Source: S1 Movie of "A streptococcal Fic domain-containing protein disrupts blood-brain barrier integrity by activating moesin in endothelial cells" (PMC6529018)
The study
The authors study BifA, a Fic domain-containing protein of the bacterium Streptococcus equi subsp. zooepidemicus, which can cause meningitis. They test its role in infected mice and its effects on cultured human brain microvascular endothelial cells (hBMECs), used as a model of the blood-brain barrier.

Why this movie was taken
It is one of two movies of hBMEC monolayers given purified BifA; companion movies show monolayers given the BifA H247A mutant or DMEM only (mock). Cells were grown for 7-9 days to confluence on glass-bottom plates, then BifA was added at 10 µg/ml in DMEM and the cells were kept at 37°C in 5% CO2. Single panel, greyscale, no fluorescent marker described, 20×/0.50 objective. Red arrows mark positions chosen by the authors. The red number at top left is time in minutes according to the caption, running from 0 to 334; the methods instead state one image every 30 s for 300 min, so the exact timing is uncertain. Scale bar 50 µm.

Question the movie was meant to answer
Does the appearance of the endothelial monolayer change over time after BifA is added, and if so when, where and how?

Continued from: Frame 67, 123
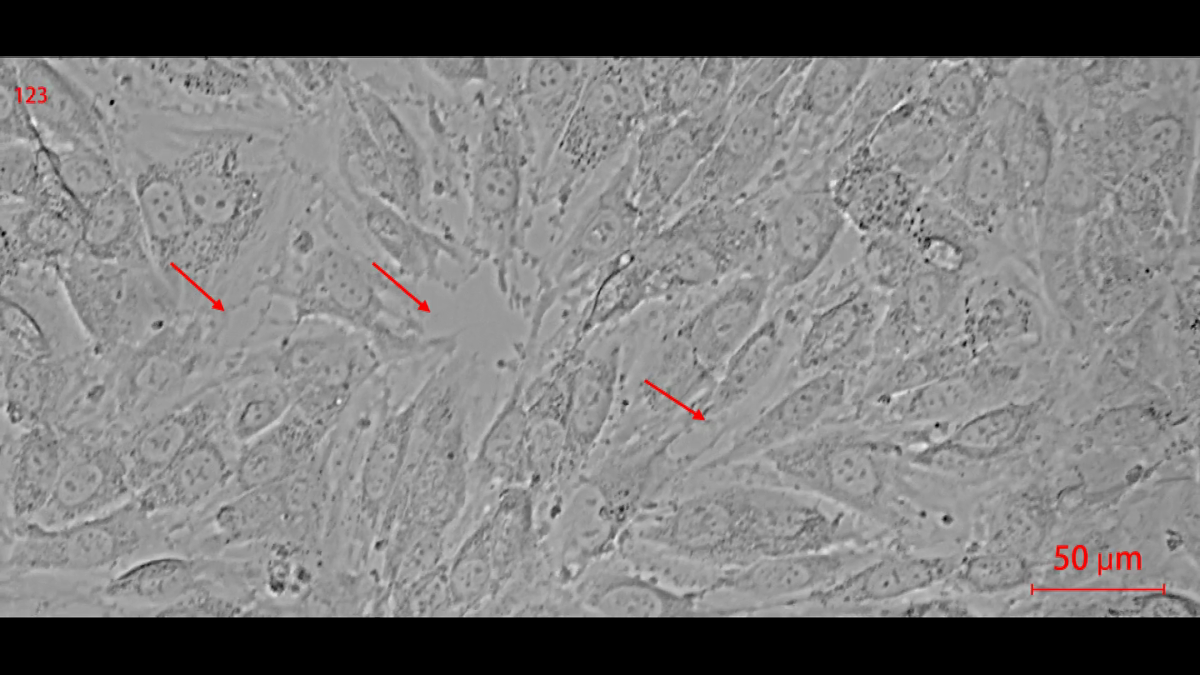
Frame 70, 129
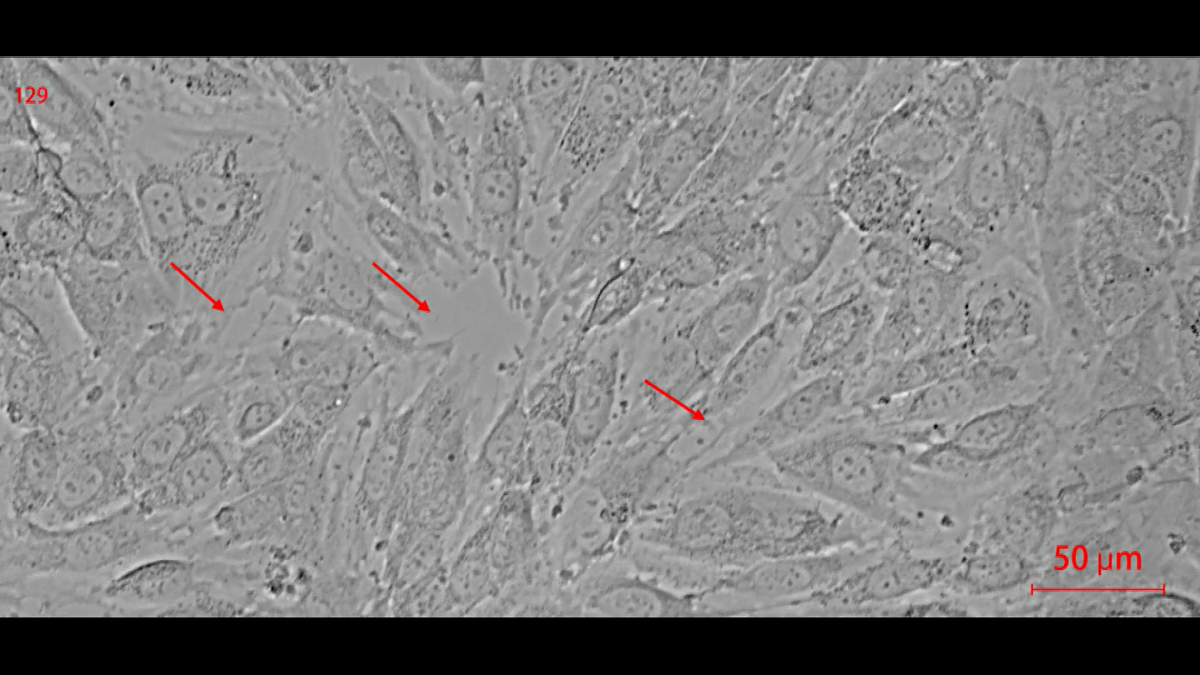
The monolayer mostly holds its new, partly opened state over these six minutes, suggesting that retraction proceeds in steps with pauses. The bare-looking space at the middle arrow keeps its concave, spiky rim and does not clearly widen, so cells around it probably still have enough adhesion to balance their pull. The scalloped margin at the left arrow does not visibly retreat, and the lower arrow remains ambiguous.

Just beyond the gap, a dark-edged, lens-shaped cell with a bright bead at its tip keeps its outline, so it is thick at its margin but not visibly contracting further. Near the upper left margin, a dark, straight cell edge does change: it bends into a curled outline, perhaps as tension along it eases or the margin folds.

The bright oval cell loses some contrast while remaining small, which weakens my suggestion of early death: it could be flattening slightly or shifting out of focus. In the close-up, the lens-shaped cell keeps its borders, and a neighbour's granules sharpen without clear spreading or retraction.

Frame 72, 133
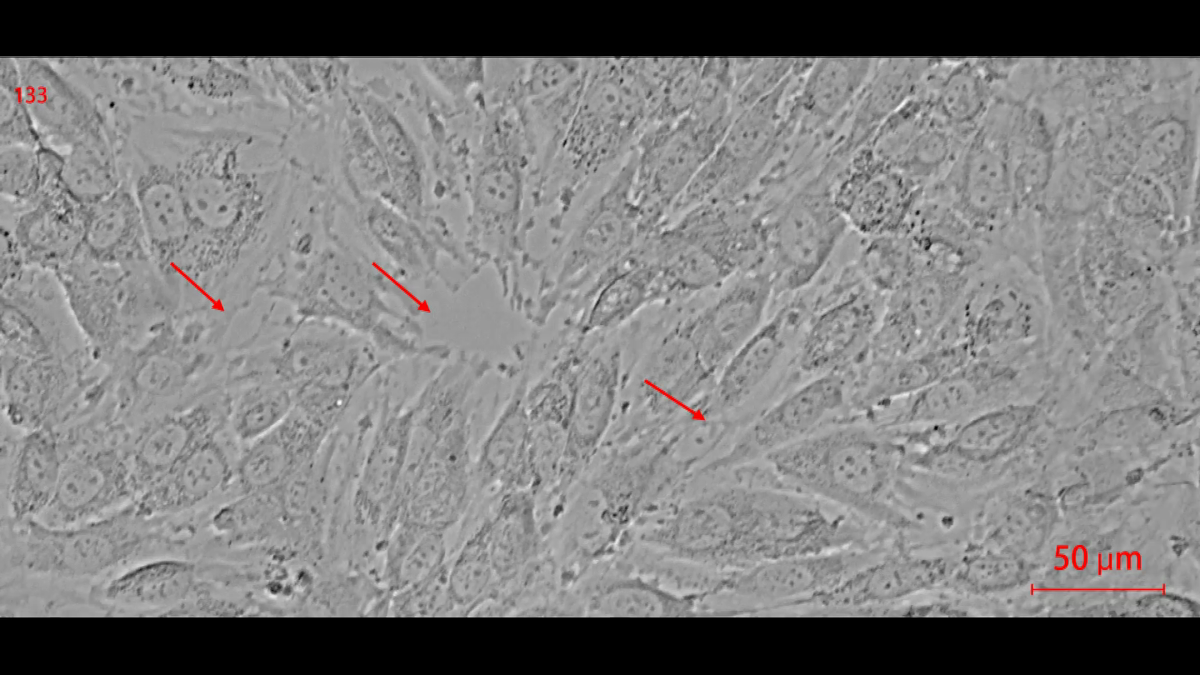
The opening at the middle arrow persists, and the cells around it now show a clearer boundary. By clock 133 the rim facing the lower cells, indistinct at clock 129, forms a ragged edge enclosing the featureless space, while the spikes on the upper side remain. The lower cells have probably drawn in and thickened their thin margins, leaving small points where adhesions still hold. The space does not clearly widen, so edge definition is stronger evidence here than continued retraction, and a focus change may contribute.

Just beyond the gap, the lens-shaped cell loses part of its heavy dark edge and looks broader and flatter without growing longer, so it has probably relaxed in height, although focus could soften the edge too. The small bright oval cell also fades further, again weakening early death. In the close-up, the lens-shaped cell's nucleus becomes clearer while its neighbours stay in place. The left and lower arrows show no decisive new opening, so loosening remains local.

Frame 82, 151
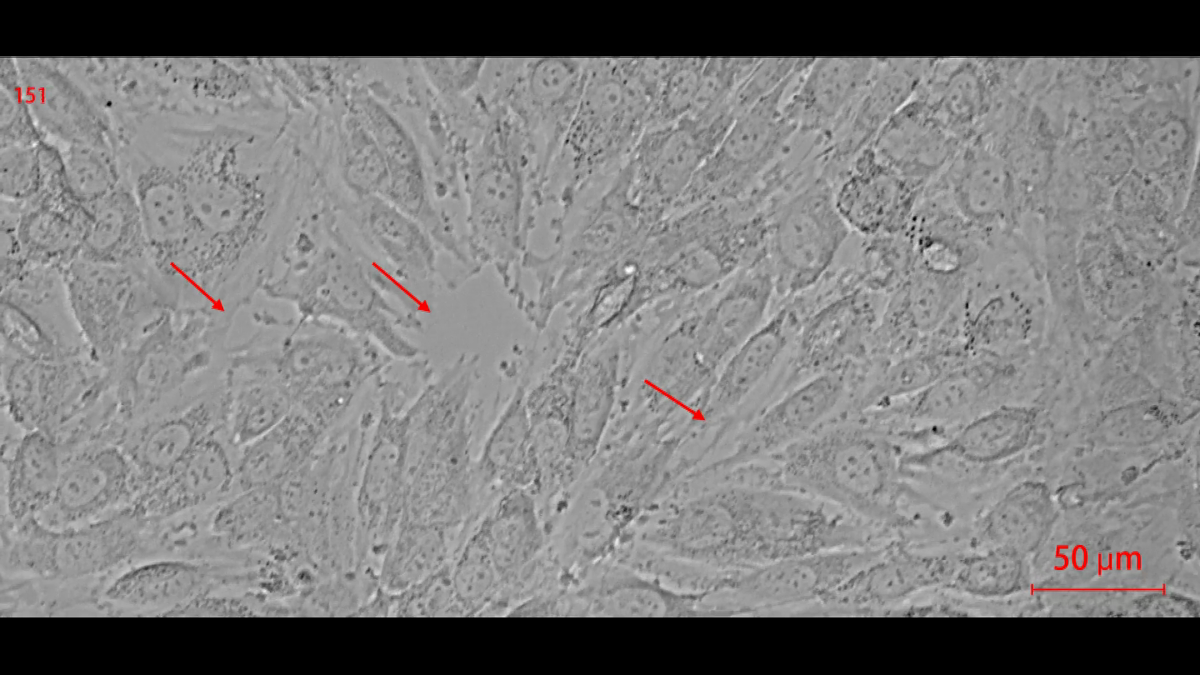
The cells around the middle arrow pull further apart, so the pause after clock 105 was not a final balance. The bare-looking space widens by roughly a quarter to a third, from about 650–700 to 800–950 µm² by clock 151. Much of the gain comes between about clock 133 and 144 along the side nearest the left arrow and the lower cells, where a dark, pointed process withdraws and the rim falls back. Short dark spikes persist along the upper rim, probably retraction fibres or adhesions that still anchor those margins, so release is uneven around the opening.

Just beyond the gap, the lens-shaped cell narrows into a smaller, folded body from about clock 138, which suggests renewed contraction; the bright bead at its tip was there before. The small bright oval cell beside the granule-rich cell is again strongly refractile and stays so; its earlier fading was probably focus, so rounding or injury remains possible.

Near the left arrow, a dark, pointed process advances into one pocket of the smooth area, while the patch at the arrow itself stays clear. The lower arrow remains ambiguous. Local contraction thus coexists with protrusion, and most cells remain spread.

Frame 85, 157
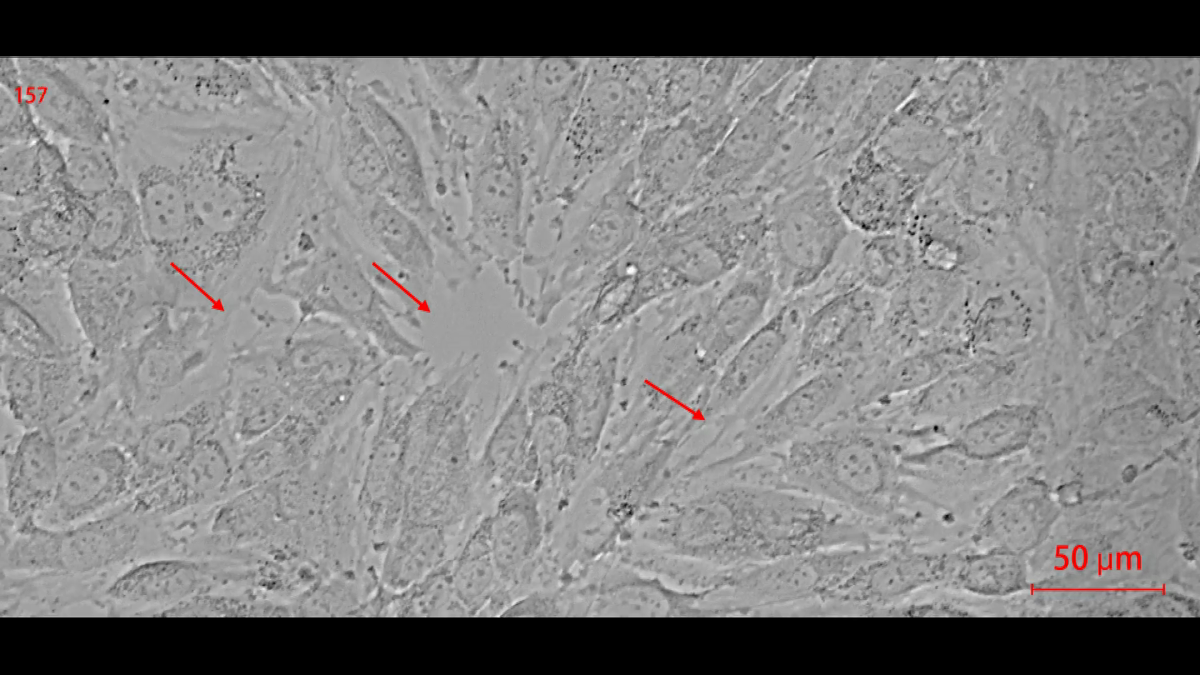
The monolayer holds its more widely opened state over these six minutes, suggesting that the pull of the cells around the middle arrow is again roughly balanced by their remaining adhesions. The bare-looking space keeps its size, neither widening clearly nor being refilled by advancing lamellae, and short spikes still stand along its upper rim.

Just beyond the gap, the folded lens-shaped cell's dark rim lightens somewhat by about clock 155, but its folded outline stays in place. The change is small enough for focus to explain, so I read neither recovery nor progressing damage from it. The granule-rich cell remains compact.

In the close-up, the lens-shaped cell keeps its tapered attachment to its neighbours, and the perinuclear granule arc stays in place, so both adhesion and internal organisation persist there. Nearby nuclei and edges sharpen without clear movement. A small smooth patch remains at the left arrow and the lower arrow shows no decisive opening, so visible loosening under BifA remains local.

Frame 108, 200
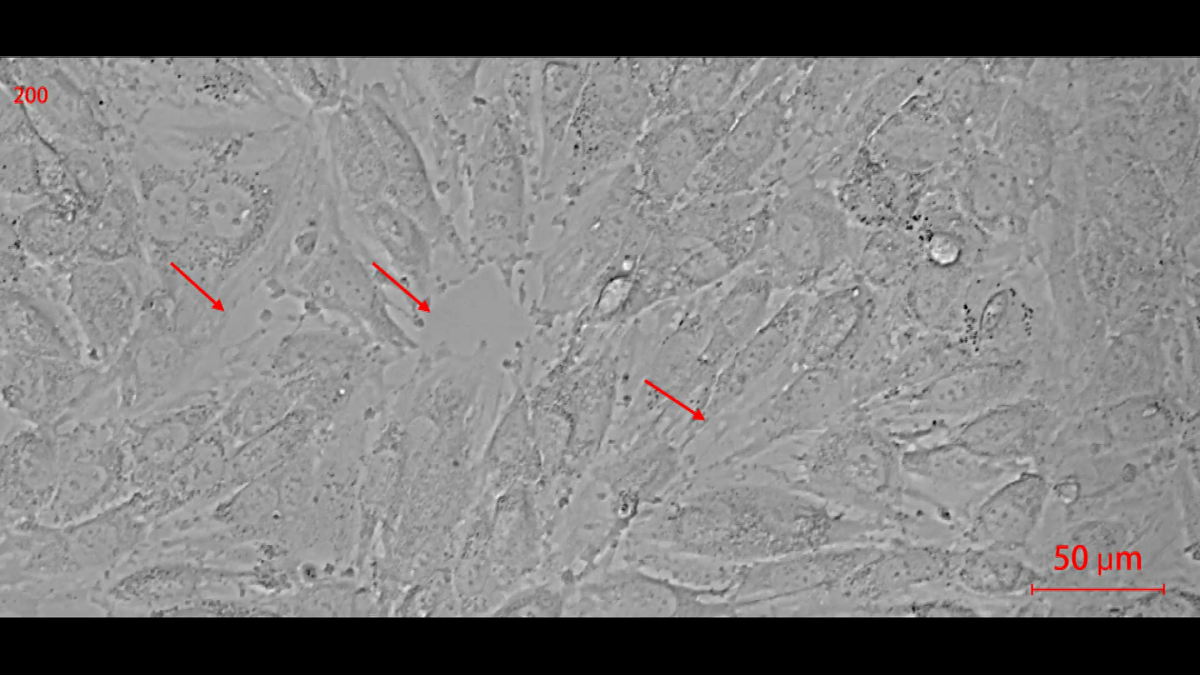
The cells around the middle arrow first let their opening widen slightly, to about 950 µm² by clock 180–187, and then begin to push back into it. From about clock 189 the lower cells send short, dark-tipped flaps into the featureless space, and by clock 200 a smoother lower margin stands further in, leaving the opening perhaps a tenth smaller and rounder. These are probably lamellae driven by new actin growth; in other endothelia, Rac1 supports such protrusion and barrier recovery (PMC4320108, PMC4254100). Retraction here is therefore at least partly reversible. At the left arrow a small smooth patch stays visible beside thin, streaked cytoplasm, so a second opening remains undecided. The granule-rich cell loses its high-contrast rim, perhaps by flattening, though softer edges across the layer suggest focus contributes.

Single cells go the other way. The small oval cell becomes a refractile sphere about 8 µm across by about clock 185 and stays round, strengthening detachment or early death. The folded cell beyond the gap turns plump and bright from about clock 172. In the close-up, the body inside the granule arc narrows into a crisp, lens-shaped outline, perhaps a shrinking nucleus or a vacuole. BifA's role in either trend still needs the controls.

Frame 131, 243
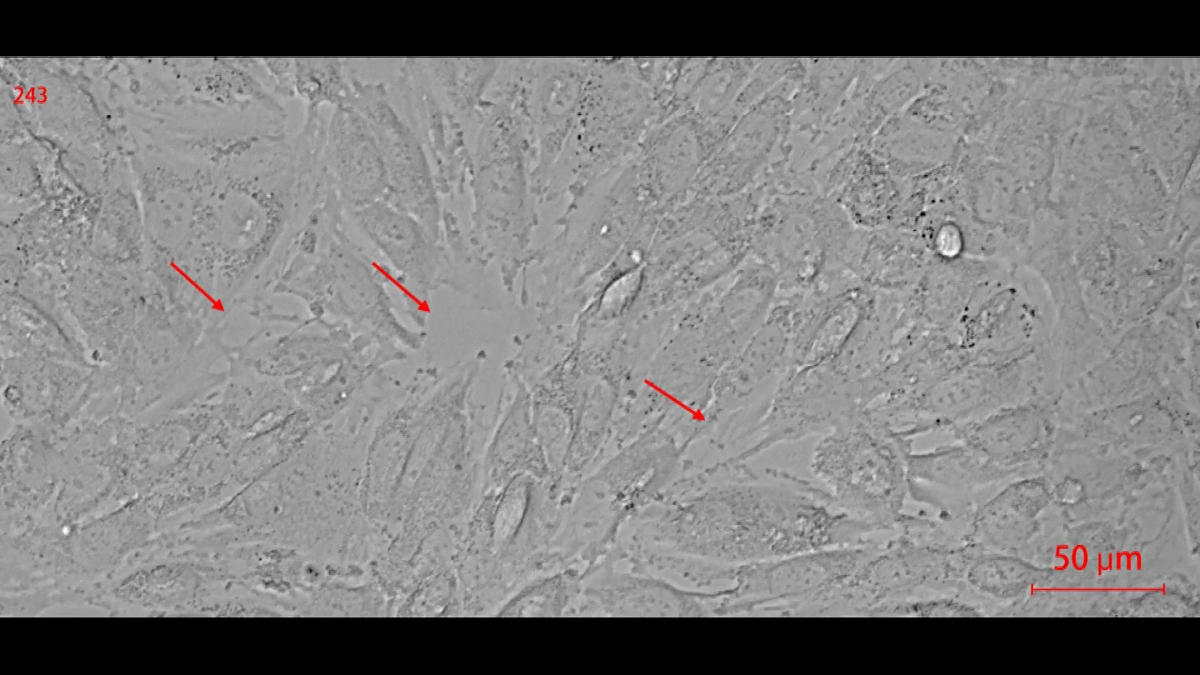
The monolayer keeps redistributing tension cell by cell, and the cells at the middle opening make two separate attempts to cover it. Around clock 209–222 a cell on its left side raises a thick, curled dark lip toward the space, probably a ruffling or folded lamella, which is withdrawn by about 231. From about 233 a thin, textured sheet then advances from the upper cells and by clock 243 covers roughly the upper third of the space. Its texture makes a lamella likelier than bare substrate.

Below this site, a spindle-shaped cell becomes a bright, folded lens by about clock 228, probably shortening and thickening. The broad granular cell near the lower arrow gathers into a compact body with a scalloped edge, leaving a smooth, three-sided patch of about 100 µm² on one side. On its other side, bright slots open between finger-like processes that still tie it to its neighbour, probably retraction fibres. At the left arrow, the small smooth patch is rounded and clearly bounded from about clock 228, with pointed processes beside it.

The refractile cell becomes a smooth oval, still 8–9 µm across, on a thin strand, probably a retraction fibre: dying or detaching, but tethered. Inside the granule arc, the crisp outline becomes irregular, weakening my suggestion of a steadily shrinking nucleus.

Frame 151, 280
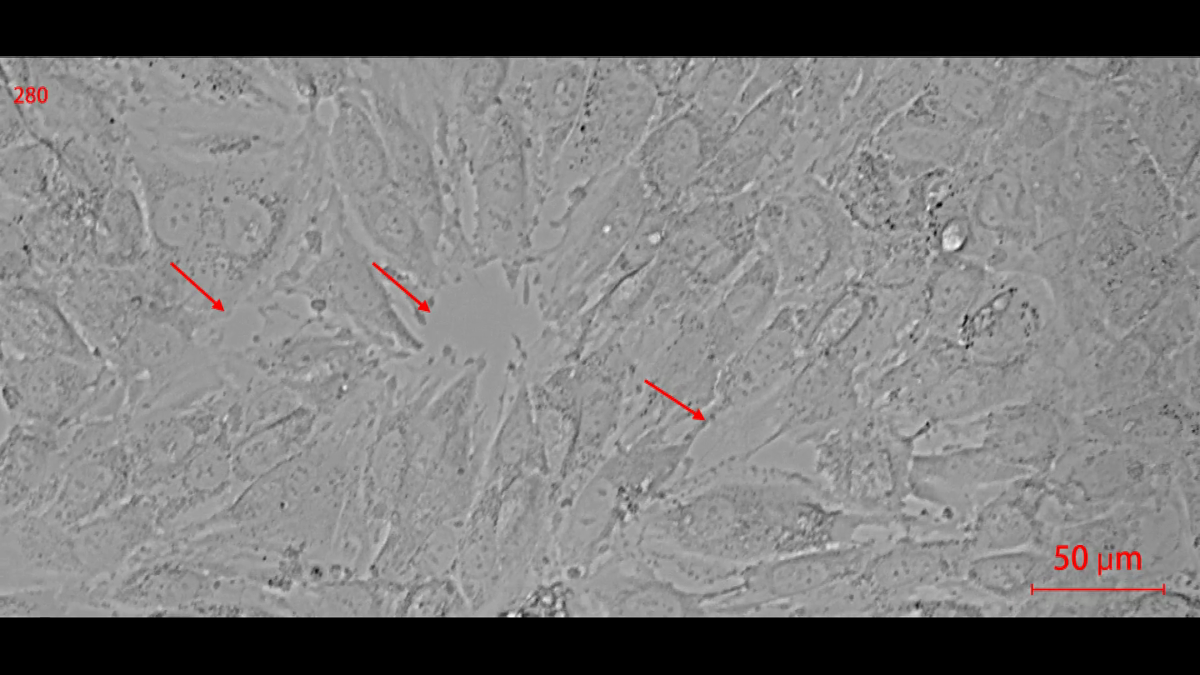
The cells around the middle arrow lose the sheet they had started to spread, so their opening reappears while another forms near the lower arrow. The textured sheet retreats by about clock 252–256. By clock 280 a featureless area of about 900 µm² again lies behind a sharply cut, concave upper rim. The lamella there was probably unstable and pulled back by tension; the refilling did not last.

At the lower arrow, the cells draw back to leave a second smooth area with a dark, concave edge, separated from the three-sided patch by a thin, streaked process. Together these make a second opening likely, though faint streaks suggest that some cytoplasm remains.

The folded cell beyond the gap and the bright spindle cell below it flatten into dull, spread outlines, mostly by clock 267–280, so their contraction was largely reversible. In the close-up, granular cytoplasm from an oval cell gradually fills a clear slot beside it. The refractile cell now shrinks a little, to about 8 µm, in keeping with death or detachment.

At the lower edge, a flat cell suddenly gains a dark outline at about clock 269, and by 272 bright spheres a few micrometres wide cover its place. This is probably vigorous blebbing. The left patch does not clearly widen. Loosening remains local and dynamic.

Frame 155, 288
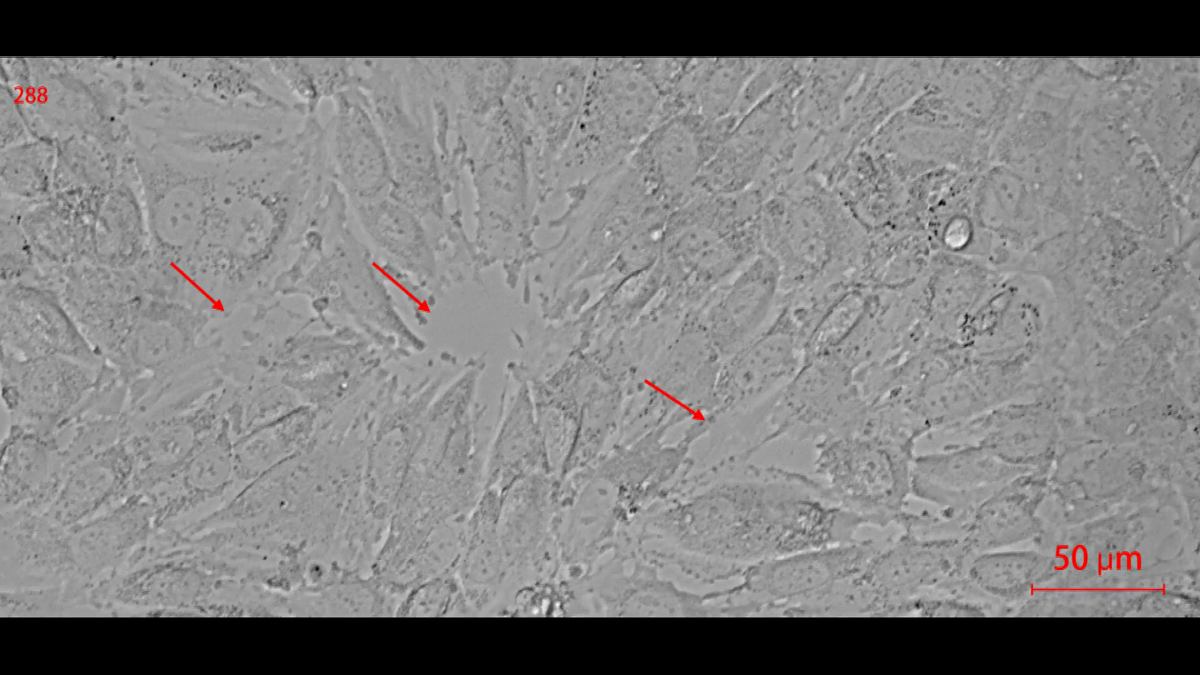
The monolayer mostly holds its shape over these eight minutes, with cells around the middle arrow neither pulling further apart nor rebuilding a clear bridge. Their opening keeps roughly its size. Its upper rim softens slightly and a short, dark process stands out at the side facing the lower arrow, so a few thin extensions probably persist there, although focus may contribute. Tension and adhesion again seem roughly balanced.

At the lower arrow, the two smooth areas keep their concave, scalloped borders on either side of the thin streaked process, so retraction there has lasted and a second opening stays likely. At the left arrow, small processes and thin, textured cytoplasm push into part of the smooth patch from about clock 284, probably lamellae from neighbouring cells, but its centre stays clear.

In the close-up, granular cytoplasm stops advancing into the clear slot, and the granule arc stays in place. The refractile cell remains rounded and tethered nearby without breaking up. At the lower edge the bright spheres stay on the same site but keep changing size and arrangement, as expected of an attached, blebbing cell.

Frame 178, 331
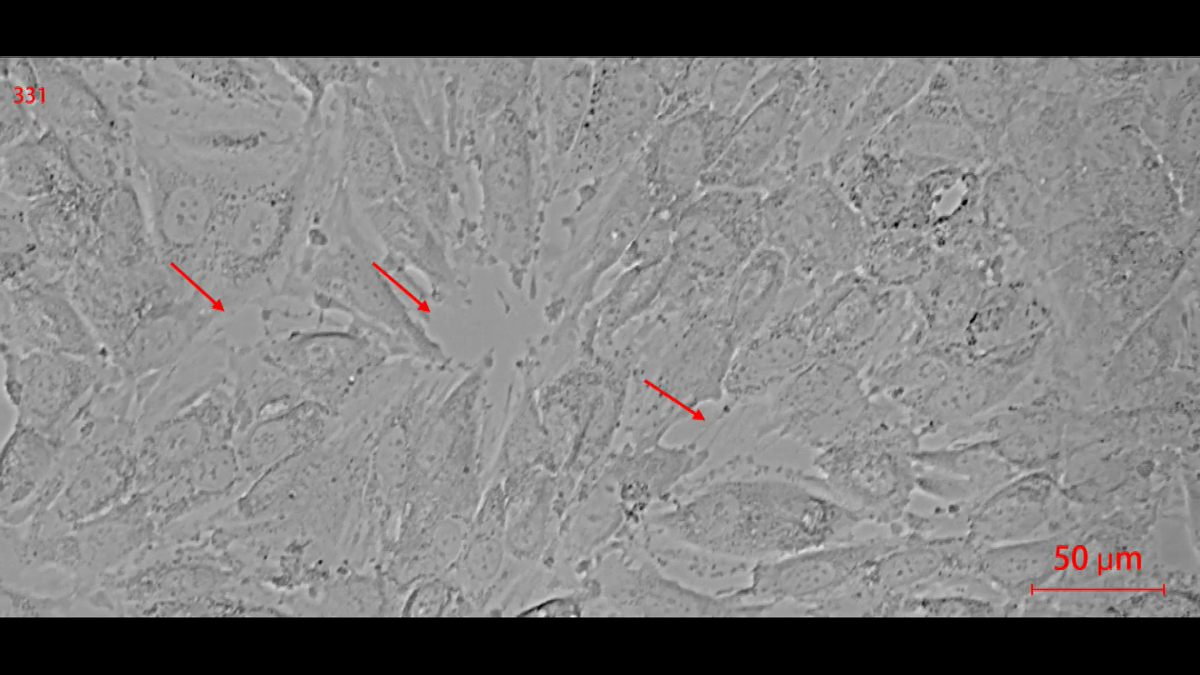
The small refractile cell finally gives way while the middle opening persists. This cell loses its smooth surface from about clock 303, stays round until about 316, then collapses to a small remnant by 323 and is gone by 325. Small fragments lie nearby at 331, so it probably died and broke up or detached. Just as it disappears, a smooth oval area edged with dark granules opens beside its former site within the granule-rich territory. It could be a small gap or a large vacuole.

Cells around the middle arrow keep their space open, with short dark remnants, perhaps broken retraction fibres, along its upper side. At the lower arrow, a cell above gains a rounded, bright margin from about 310, probably by drawing in, and the smooth area below widens, yet fine streaks suggest thin cytoplasm remains. At the left arrow the patch clears again after small flaps enter it around 310. Beside it, a cell thickens into a lens with a heavy dark edge.

At the lower edge, the blebs are gone by 293 and a thick, dark, curved margin takes their place and stays. The blebbing cell has therefore probably contracted or rounded rather than drifted away. Most cells remain spread, so this is local loosening plus one lost cell; BifA's role rests on the controls.

